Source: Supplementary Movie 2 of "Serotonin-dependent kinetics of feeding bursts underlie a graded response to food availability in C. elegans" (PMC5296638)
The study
The authors keep single adult hermaphrodite worms in a custom microfluidic device with a constant flow of bacteria at a set density, film the pharynx for long periods, and measure how pumping (contraction and relaxation of pharyngeal muscle) depends on food and on serotonin.

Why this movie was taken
It illustrates the image-analysis method. It is a bright-field close-up, without fluorescence, of the posterior bulb around the grinder, the dark structure near the centre. Layout, judged from the frames and Fig. 1b: left, grey image; middle, difference between consecutive frames (blank in the first frame); right, a paler grey image with the changed pixels overlaid. Red marks pixels that became darker, blue those that became brighter; these are computed colours, not stains. Recordings in the study were made at 50 frames per second and 0.65 µm per pixel (10x objective), but this crop is enlarged and has no clock or scale bar. Playback speed, genotype and food density are not stated for this clip.

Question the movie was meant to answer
How does the grinder region change from frame to frame, and can its movements be picked out by subtracting consecutive images?

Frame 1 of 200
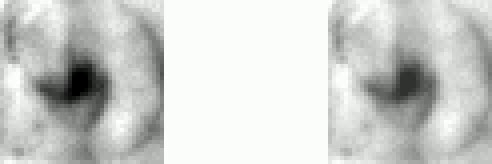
The posterior bulb of the pharynx crushes bacteria and passes the debris to the intestine. Its pm6 and pm7 muscle cells surround a three-sided lumen, and its grinder is a set of hard, ridged cuticle plates lining that lumen. From other work, when these radially arranged muscles contract they pull the plates outward and rotate them, and when they relax the plates spring back, so each pump is one grinding stroke. The muscle is excitable by itself, but cholinergic MC neurons pace fast pumping and glutamatergic M3 neurons hasten relaxation. Serotonin, released when food is present, raises the rate to about four or five pumps per second, so at 50 frames per second one cycle would span roughly ten frames. The test here is whether each stroke moves the plates abruptly enough to show up by subtraction.

The grinder now appears as a dense core with tapering arms, contrasted because its thick cuticle bends and scatters light more than the paler muscle around it. The arms are probably plates or folds of the lumen seen obliquely, and the curved dark margin to one side probably marks the bulb's edge. With no earlier frame to subtract, I cannot yet tell whether the muscle is relaxed or contracted.

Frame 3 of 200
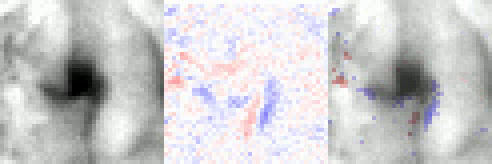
The grinder plates are now moving within the bulb, probably as the pm6/pm7 muscles change tension during part of a pump. In the first step the signal is broad and weak: tissue on one side of the core darkens, the opposite side brightens, and the bulb margin changes too, so a small shift of the whole bulb or worm may contribute. In the second step the change is concentrated on the grinder's arms. One arm shifts toward the bulb's midline, leaving a brightened strip on its outer side and a darkened one on its inner side, while the other arm's tip brightens as it draws toward the core. With the far margin now nearly quiet, whole-bulb drift explains this poorly, and folding or rotation of the plates fits better.

The inward motion could be plates springing back as muscle relaxes or rotating as it contracts; two steps, about 40 ms if the clip keeps every recorded frame, cannot decide. Subtraction does already pick out plate movement, but not yet a full stroke.

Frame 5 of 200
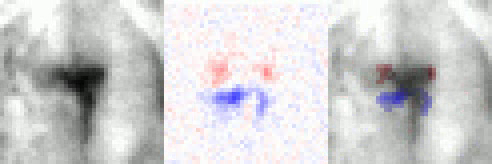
The grinder plates now swing together through a large part of a stroke, probably as pm6/pm7 tension falls. Over two steps, the compact core with its hooked side arm opens into a T-shaped figure. Both shoulders darken on the edge away from the stem and brighten on the stem-facing side, so the plates on both sides move the same way, while the stem draws in slightly and becomes more distinct. The subtraction appears to be aligned first, so the quiet bulb margin, clearest in the second step, does not exclude drift of the whole bulb; it shows the plates moving relative to the bulb.

The study's whole-head movie gives the direction. There a grinder of the same shape has its stem toward the intestine, and the hooked posture comes with a dark, widened lumen in the anterior bulb and isthmus, while the T comes with a thin, faint one. Radial muscle opens the lumen when it contracts, and corpus and posterior bulb contract almost together in other work (PMC4791602). So, if this close-up is oriented the same way, the plates are swinging forward toward the isthmus as the muscle relaxes. The motion has not yet reversed, so a full pump is still unproven, but subtraction clearly isolates the swing.

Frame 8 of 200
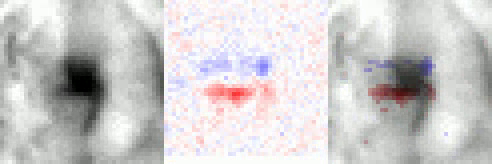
The grinder plates reverse and swing back toward the intestine, so pm6/pm7 have probably passed from relaxation into contraction. The turnaround starts gently: in the first step the plates barely move and only the stem shifts sideways. The next step darkens the stem-facing side of the shoulders and brightens their tips, and the last is the strongest, with a dark band on the stem side and a bright one opposite, the inverse of the earlier swing. The T folds into a compact core with a shorter, curved stem, much like the start.

Swing and return fit within about seven steps, roughly 140 ms if no frames are dropped, plausible for fast pumping. The T lasts only briefly. If it is the relaxed posture, as the open lumen that accompanies the hook in the whole-head movie suggests, the muscle rests only a step or two before it is excited again, and this backward swing is the power stroke that drags the ridged plates across the food. This view shows no lumen outside the bulb, so it cannot confirm the phase by itself.

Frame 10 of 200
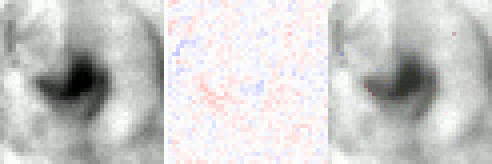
The grinder plates finish their backward swing and stop almost at once, probably because contracting pm6/pm7 muscle has pulled them to the end of their travel. In the first step they are still moving fast: the lumen-lining arms sweep on in the same direction as before, darkening in a curved band on the stem side and brightening on the opposite side, and one arm spreads into a long, tapering hook while the stem shortens. In the next step the subtraction is nearly blank, with only faint residue along that hook.

The compact shape in my last note was therefore mid-swing, not the end of the stroke; the present dense core with tapering arms is closer to the opening posture. Out and back takes about eight steps, roughly 160 ms if no frames are dropped. The abrupt stop suits plates held briefly against the pull of contracted muscle, though the limit itself cannot be seen. For the method, a still grinder leaves little signal, so each swing stands out clearly.

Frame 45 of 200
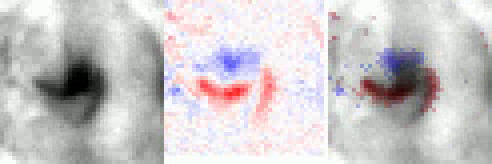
The grinder is still stroking the same way, with no visible loss of range or change in end posture, so pm6/pm7 are probably still cycling fully between contraction and relaxation. The plates have just swung back into the dense core with a tapering hook seen at the previous frame, probably the contracted posture. The subtraction is now strong because this frame catches the last fast step of that backward swing, whereas the earlier one caught the stop.

Within the latest stroke, the side arm and stem start forward together in one step, the next step moves mainly the stem, and the plates then swing quickly into the T. They nearly pause there for about two frames, the stem shifts first, and the plates snap back over the last two steps. Nine steps span the cycle, about 180 ms or 5–6 pumps per second if no frames are dropped, fast but plausible for a feeding worm. If the T is relaxed muscle, that pause of about 40 ms is nearly all the rest between contractions.

This frame closely resembles the one nine steps earlier, but its grain differs, so the likeness reflects a very regular stroke rather than the same image shown again.

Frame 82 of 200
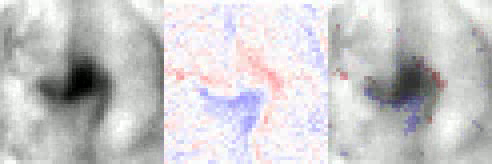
The grinder is still being driven through full strokes, with the same T-shaped excursion and the same compact posture with a tapering hook, so nothing suggests pm6/pm7 are tiring. In the latest cycle the arms' stem-facing edges brighten gradually over about three steps, the plates then swing abruptly forward into the T and dwell briefly, and the backward swing spreads over about three steps, strongest in the middle. The arms are now already moving forward again, one step after that swing ended.

If the hook is contraction, as the open lumen in the whole-head movie suggests, the backward swing and brief hold would fit the calcium-channel (EGL-19) plateau of the muscle's action potential. The slow start and abrupt finish of the forward swing would then be relaxation, following fast repolarization by the potassium channel EXP-2. Those channel roles come from other work (PMC12002347); no voltage is measured here.

The cycle still takes about nine steps, but the timing of the backward swing varies slightly between cycles, as expected of a living pump.

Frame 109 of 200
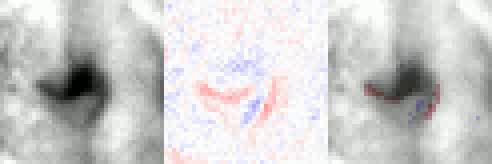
The grinder still makes full-range strokes and returns to the same core with tapering hook, so pm6/pm7 show no sign of tiring. The latest stroke looks irregular, but the irregularity is not muscular. The plates swing forward into the T over about three steps, hold, and begin to close through the square core. They then appear to jump back to the T for one frame and snap almost to the hook in the next, giving the strongest subtraction of the stroke. That extra T is the same recorded image as the one four frames earlier, slightly displaced and with the same grain. Without it, the plates simply pass from T through square core to hook, probably as contraction builds, and are now only settling, with faint change along the arms' edges.

There is therefore no evidence that tension dipped, that M3 interrupted the contraction, or that a second contraction began early. This stroke took ten frames of the clip and nine without the repeated one, the usual length.

The subtraction treated the repeated image as real, producing a false forward swing and an exaggerated backward one. Counting every forward signal would score two pumps where the muscle made one.

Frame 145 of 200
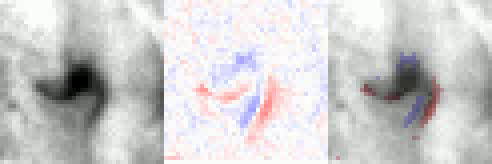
The pm6/pm7 muscles are still driving full grinder strokes, and the latest one is a single clean excursion. The plates swing forward into the T, hold nearly still with an almost blank subtraction, then swing back over about four steps. The stem shifts first, the shoulders follow, the fastest swing comes next, and the arms are now completing the tapering hook.

The stem also led earlier backward swings, so the lumen's parts are probably pulled in sequence. If this is the contracting phase, tension may rise first around the lumen behind the grinder, perhaps because pm7 contracts slightly before pm6, though oblique viewing of one rotation could look similar. The square core appears during both the forward and the backward swing, so it is a normal intermediate posture and does not by itself tell whether the muscle is gaining or losing tension.

The cycle remains about nine steps. The forward swing gives two strong bursts of change with a weaker step between, so pumps are better counted by complete out-and-back swings than by individual bursts.

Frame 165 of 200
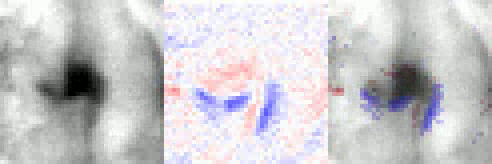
The pm6/pm7 muscles have completed another clean stroke and are already starting the next, which the grinder shows by moving again after just one nearly signal-free step in the compact posture. The arms' stem-facing edges are brightening while the core darkens on its opposite side, the same forward pattern that began the previous stroke nine steps earlier.

That stroke built through two graded steps, side arm and stem moving together, then one abrupt swing into the T. After a brief near-pause, the plates swung back over about three steps.

If the hook is the contracted posture, the muscle holds its shortened state only briefly and is now beginning to relax; the brief pause at the T would be its rest, ended by re-excitation, probably from MC. Contraction and relaxation together then fill most of the cycle and would limit the rate, making M3's shortening of contraction, known from other work (PMC4791602), especially useful. Neither neuron is measured here.

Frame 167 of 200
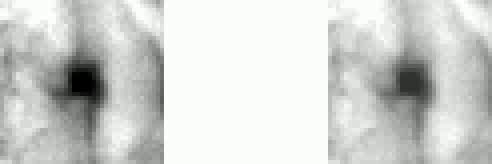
The grinder is now in an intermediate posture, probably carrying on the forward swing, and so the relaxation, that was just starting. A single fully black frame separates the two views and the subtraction is blank because it has no earlier image to compare, not because the plates or pm6/pm7 are still.

The side arm is shorter than before the break, the core is squarer and the stem more distinct, which is the change seen one step into earlier forward swings. The tissue around the bulb also differs from the view just before the break by no more than ordinary neighbouring frames do, and resembles that view more than any earlier one. This is therefore almost certainly the same worm with little or no time lost, and not a return to the start of the clip.

One still view cannot prove the direction, because the plates pass through this posture both ways. Whether the black frame replaced an exposure or was merely added is also unknown, so timing across it is uncertain by about one frame.

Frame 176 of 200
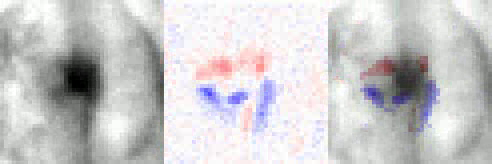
The pm6/pm7 muscles carry the grinder through one stroke and into the next. The ambiguous posture in my last note was part of a forward swing, because the plates reach the T in the very next step and then nearly pause. On the backward swing, probably contraction, the stem shifts first and the arms then sweep stem-ward to re-form the hook. The next forward swing starts faintly along the arms and core, then shifts mainly the stem, before the arms move strongly into the square posture. Tension may thus change unevenly across the bulb in both phases, though oblique viewing remains an alternative. The same square posture recurs, again on the way forward, after nine steps.

The bulb margin now lies closer to the grinder and stays there as the plates swing forward, so this is probably a slow shift or roll of the worm rather than part of the stroke.

The stroke that was starting before the black frame therefore appears to have been completed, and the images here do not repeat earlier ones, so pumping probably continued through the gap.

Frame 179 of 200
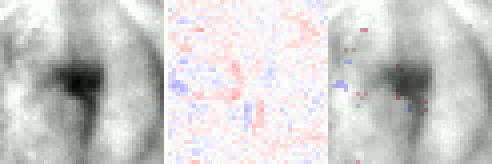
The pm6/pm7 muscles complete the relaxation they had begun, pause briefly, and have probably just started to contract again. The plates go from the square core to the T in one abrupt step, with the side arm and stem sweeping together. The next subtraction shows only grain-like noise, so the plates are held still, which fits a short rest between contractions if the T is the relaxed state.

In the latest step the stem shifts opposite to its forward direction, while the side arm's base darkens only faintly on its stem-facing side. The stem therefore seems to lead the backward swing again, supporting staggered loading of the lumen, though the signal is weak. Scattered change across the surrounding tissue and a blank alignment strip suggest the bulb also moved slightly.

The T again follows one step after the square posture, as it did last time, and about nine steps separate the two Ts. The rhythm is therefore unchanged to within a frame.

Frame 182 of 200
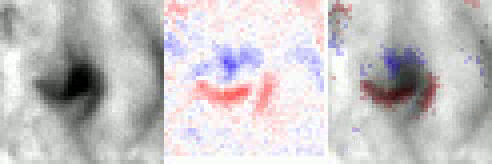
The pm6/pm7 muscles now carry the grinder through its backward swing, so the faint stem movement in my last note was a real start to the reversal. The swing builds up rather than snapping. First the core's stem-facing edge darkens and one shoulder recedes while the stem keeps shifting the same way. Both shoulders then sweep stem-ward in a broad, strong step. In the latest step the side arm sharpens into the tapering hook and the stem shortens and curves. This stem, core, side-arm order again suggests that different parts of the lumen are pulled in turn, with oblique viewing still an alternative.

The swing took about four steps, roughly 80 ms if no frames are dropped. If the hook is contraction, tension probably builds progressively as the muscle shortens against the stiff plates, rather than reaching its peak at once.

The last subtraction is still strong, so the plates have not visibly stopped. It also includes changes at the bulb margin and in tissue across from it, probably a slight shift of the worm, though the bulb changing shape as it contracts could contribute.

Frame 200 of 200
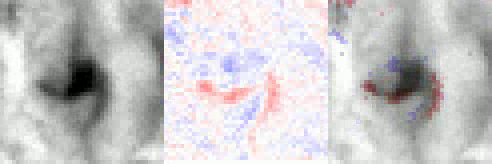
The pm6/pm7 muscles bring the grinder to the end of another stroke at an unchanged pace: the plates re-form the tapering hook nine and eighteen steps after my last note, about 5–6 pumps per second if no frames are dropped. After the previous hook, the plates barely settled for one step before moving forward again in two abrupt swings with a near-pause at the square core, so tension probably falls in stages. After a brief hold in the T, the stem begins the backward swing weakly, the shoulders sweep back fastest, and the last movement is weaker as the hook sharpens.

The forward swing takes about three steps and the backward one three to four. The difference between T and hook is now about a fifth smaller than before the black frame. Because the bulb margin has also moved closer to the grinder, a roll of the worm is likelier than weaker contraction, but this view cannot separate them.

Subtraction does pick out grinder strokes, because forward and backward swings reverse the change along the arms. It cannot by itself show which swing is contraction, or what MC, M3 or serotonin contribute.

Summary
The posterior bulb is a muscular mill: the radial pm6/pm7 muscles move cuticle plates lining the lumen to crush bacteria. In other work, contraction rotates the plates (PMC7239488), and they return on relaxation. MC neurons pace pumping and M3 neurons shorten contractions (PMC4791602); serotonin raises the rate.

Here the grinder alternated between a dense core with a tapering hook (frames 1, 10, 109, 200) and a brief T (frame 5). There are 18 T excursions before the black frame 166 and four after it. They recur about every nine frames: 180 ms, or 5–6 per second, if the clip keeps every frame at 50 per second. The forward swing into the T took about three steps and the backward swing usually three to four, with short holds between. Range did not visibly fall before the black frame. In the last two strokes the excursion looked about a fifth smaller as the bulb margin moved closer, probably because the worm rolled. Two irregularities belong to the clip, not the muscle: frame 107 repeats the image of frame 103, and frame 166 is blank. The views on either side of the blank differ no more than ordinary neighbours, so pumping probably continued across it.

The hook is probably contraction and the T relaxation. In the study's whole-head movie, a grinder of the same shape has its stem toward the intestine, and the hook comes with a dark, widened lumen in the anterior bulb and isthmus, the T with a thin, faint one.

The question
The movie answers this clearly for detecting movement, and only partly for its physiology. The grinder's arms and stem swing out and back relative to the bulb, and subtraction isolates both directions. During the forward swing (frames 5, 176), the plates' stem-facing edges brighten and the opposite edges darken. During the backward swing (frames 8, 109, 200) the pattern inverts. When the plates pause (frame 10), little but noise remains. Signal at the bulb margin (frames 3, 182) shows that small body shifts also contribute, and the blanks in frames 1 and 167 mean no comparison image, not stillness. The repeated image at frame 107 created a false reopening, which shows why pumps should be counted as complete out-and-back swings. The close-up alone cannot identify contraction or test food or serotonin.

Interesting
1. The stem often moved before the arms on the backward swing (frames 42, 142, 179). If this is contraction, pm7 and pm6 may tighten slightly out of step, moving the plates in sequence. My confidence is low to moderate, because one rotation seen obliquely could look the same. High-speed imaging from several angles, with calcium reporters in each muscle, would separate these.

2. The forward swing often began weakly and ended abruptly (frames 38–40, 73–76, 156–158). Relaxation may start slowly and finish fast, as the stiff plates spring free once tension drops. The staging is fairly certain; the cause is a guess. Electropharyngeograms recorded during faster imaging could test whether the fast step follows repolarization, comparing wild type with M3-ablated or *avr-15* worms.

3. The grinder paused at the T for only a step or two before the next backward swing. If the T is rest, pump duration may limit the fastest rate. The short pause is fairly certain if no frames were dropped; the limit is speculative. Comparing pump duration with maximum rate across food densities, with and without M3, would test it.

